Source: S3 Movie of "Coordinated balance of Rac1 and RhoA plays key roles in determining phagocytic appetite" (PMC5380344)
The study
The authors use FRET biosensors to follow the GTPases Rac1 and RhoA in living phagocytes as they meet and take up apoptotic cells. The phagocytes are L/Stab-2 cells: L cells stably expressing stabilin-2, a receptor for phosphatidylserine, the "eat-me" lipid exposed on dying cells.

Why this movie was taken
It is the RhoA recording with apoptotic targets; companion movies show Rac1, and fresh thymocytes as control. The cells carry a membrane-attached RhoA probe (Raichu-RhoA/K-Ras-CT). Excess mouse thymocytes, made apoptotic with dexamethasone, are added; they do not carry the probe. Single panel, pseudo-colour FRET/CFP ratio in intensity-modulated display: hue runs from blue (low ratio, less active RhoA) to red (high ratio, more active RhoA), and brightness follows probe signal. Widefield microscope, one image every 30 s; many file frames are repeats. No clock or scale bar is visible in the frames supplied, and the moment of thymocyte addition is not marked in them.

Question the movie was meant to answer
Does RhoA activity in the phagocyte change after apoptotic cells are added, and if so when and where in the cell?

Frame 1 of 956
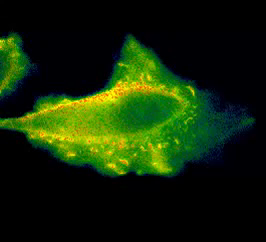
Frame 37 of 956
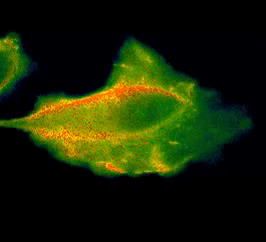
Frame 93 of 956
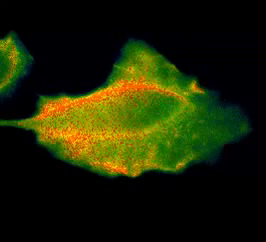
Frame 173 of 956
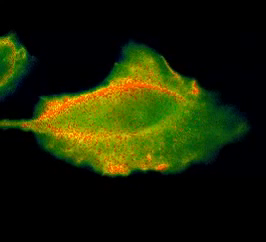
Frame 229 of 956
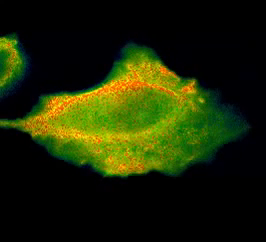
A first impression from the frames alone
Discrete folds and puncta are scarce while the cell-wide RhoA ratio is high and abundant when it is low. Seen: frame 1 has many small high-ratio folds or puncta. By 28-37 most have gone as the ratio climbs, and the thin membrane stays comparatively smooth through the plateau. From about 327-354, as the ratio falls, fine puncta return and become abundant by 403-627. The notes treat this turnover locally, not as an inverse relation with the global ratio. Inference: a high-RhoA, high-tension cortex could suppress ruffling, macropinocytosis or vesicle release, with relaxation permitting it again. Alternatives are focus differences early on, and puncta being masked when the surrounding ratio is high or noisy.

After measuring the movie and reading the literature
Surface folds fade while the RhoA signal peaks
In two of four RhoA-probe cells, both in one movie, small surface folds fade while the RhoA signal is high and return as it falls, but a third cell loses its folds before the RhoA peak and regains few and a fourth shows the opposite, so RhoA is not shown to be the cause.

What could not be tested comes first: there are no raw CFP or FRET images, no tension measurement and no buffer-only control, so cause is open.

When dying cells are added, RhoA in the phagocyte rises throughout the cell for about ten minutes, then subsides. The first reader noticed that small bright folds and dots on the thin part of the cell seem to vanish while RhoA is high and return when it is low.

In the main cell the trend is there but rests on few spots. Medians over 90 s show high-contrast spots falling from 2.4 per 1000 pixels to about 0.5 in the plateau and recovering to about 2 after 30 min; texture follows the ratio inversely (rho -0.82). Blur strong enough to erase the spots would also soften the margin, which stays steep, and folds pasted into plateau frames are detected. Against it, a brightness-only channel shows a clear loss ahead of the nucleus but a modest, later one in the lower sheet, and a coarser count shows none. Several folds persist at frames 27-35, and the later dots may not be the same structures as the early folds.

Across cells, early loss occurs in three of three RhoA-probe cells given apoptotic targets, but the full loss-and-return in two of three, both in this movie and weak in the neighbour. The S6 cell loses most folds in about two minutes, before its RhoA peak, and regains about a fifth when RhoA has largely subsided. Its nuclear rim stays fairly sharp meanwhile, although its edge softens and a brightness-only count with a cruder mask goes the other way. With fresh cells, S4 shows spots and ratio rising together. Rac1-probe cells also lose spots early, clearly in S1 and mildly in S2.

The likeliest account, inferred at about even odds, is two parallel responses to the addition that overlap in this movie. RhoA-driven cortical tension remains possible: spots lag the ratio by a minute or more in the main cell, and the authors note that constitutively active RhoA makes cells rigid.

The paper plots the RhoA curve and shows this cell (Fig 2) but, in the passages read, does not score folds, and it says liposome-evoked RhoA did not correlate with membrane motility. Searches found related ideas but no matching report. Useful next: raw CFP counts in many cells, a buffer control, and ROCK inhibition during addition.

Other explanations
1. High RhoA/ROCK tension suppresses folds and its decay permits them (first reader): about 25%. For: 2 of 3 RhoA/apoptotic cells cycle and the third has its minimum near peak ratio; the authors say constitutively active RhoA makes cells rigid. Against: S6 loss precedes the peak and barely reverses; S4 has the opposite sign; tension and ROCK dependence untested; RhoA in the S1 cell unknown.
2. Focus change, pixel noise or hue-brightness mixing: about 15% as the main cause. Against: edge, blur and transplant tests in S3; focus lock on the microscope (PFS); the S6 nuclear rim is 2.5-3.0 px while folds go. For: V counts are weak or null in S3; the S6 V count with a fixed mask goes the other way (rho +0.47 to +0.52); S6 edge steepness drops from 0.18 to about 0.15 at 6-25 min and falls with the ratio (rho -0.91); the S3 neighbour's edge is softer in the plateau (rho -0.69).
3. Medium change, osmotic or mechanical disturbance flattens folds whatever the target: about 10% as sole cause. For: mild early loss with fresh cells in S2. Against: S4 shows none. No buffer-only movie.
4. A shrinking sheet gathers excess membrane into late dots: compatible with the above. S3 sheet about 3,700 to 2,700 px; but S6 shrinks 10,000 to 8,100 px with little return.

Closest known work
Nearest opened: PMC5380344 (source): same cell and RhoA curve; does not score folds, and says liposome-evoked RhoA does not correlate with membrane motility. New here: only the fold count against the ratio, and its failure to repeat fully.
PMC10297213 (opened, RhoA passages only): Rac1/Cdc42 model of ruffling; gives the general Rac-protrusion, RhoA-retraction scheme.
Abstract openings only: PMC9012786, Piezo1 agonist inhibits EGF-induced ruffles and macropinocytosis; PMC8394172, RhoA/ROCK inhibition restores uptake in retinal epithelium; PMC8042924, Rac1 photoactivation makes ruffles.
From memory, not found by search 32: reports of RhoA activation within ruffles, which would argue against simple suppression; a lead only.

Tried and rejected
Coarse V spot count: no inverse relation; kept as evidence against. Single-image low-threshold counts: null or positive, dominated by pixel speckle; 90-s medians used instead. Fixed ellipse on S6 in V: positive correlation; speckled single images and poor mask, but not rerun in V with the tracked mask, so it still counts against. S6 rim band: apparent return to 3.9-4.7, not used because the bright perinuclear rim enters the band as the sheet shrinks; tracked mask gave 1.1. One run gave no output. S4 started with few spots (0.35 per 1000 px), so it is a weak control. S2 colour jumps early (ratio index -26 to +10 to -24), so its ratio correlation is not used.

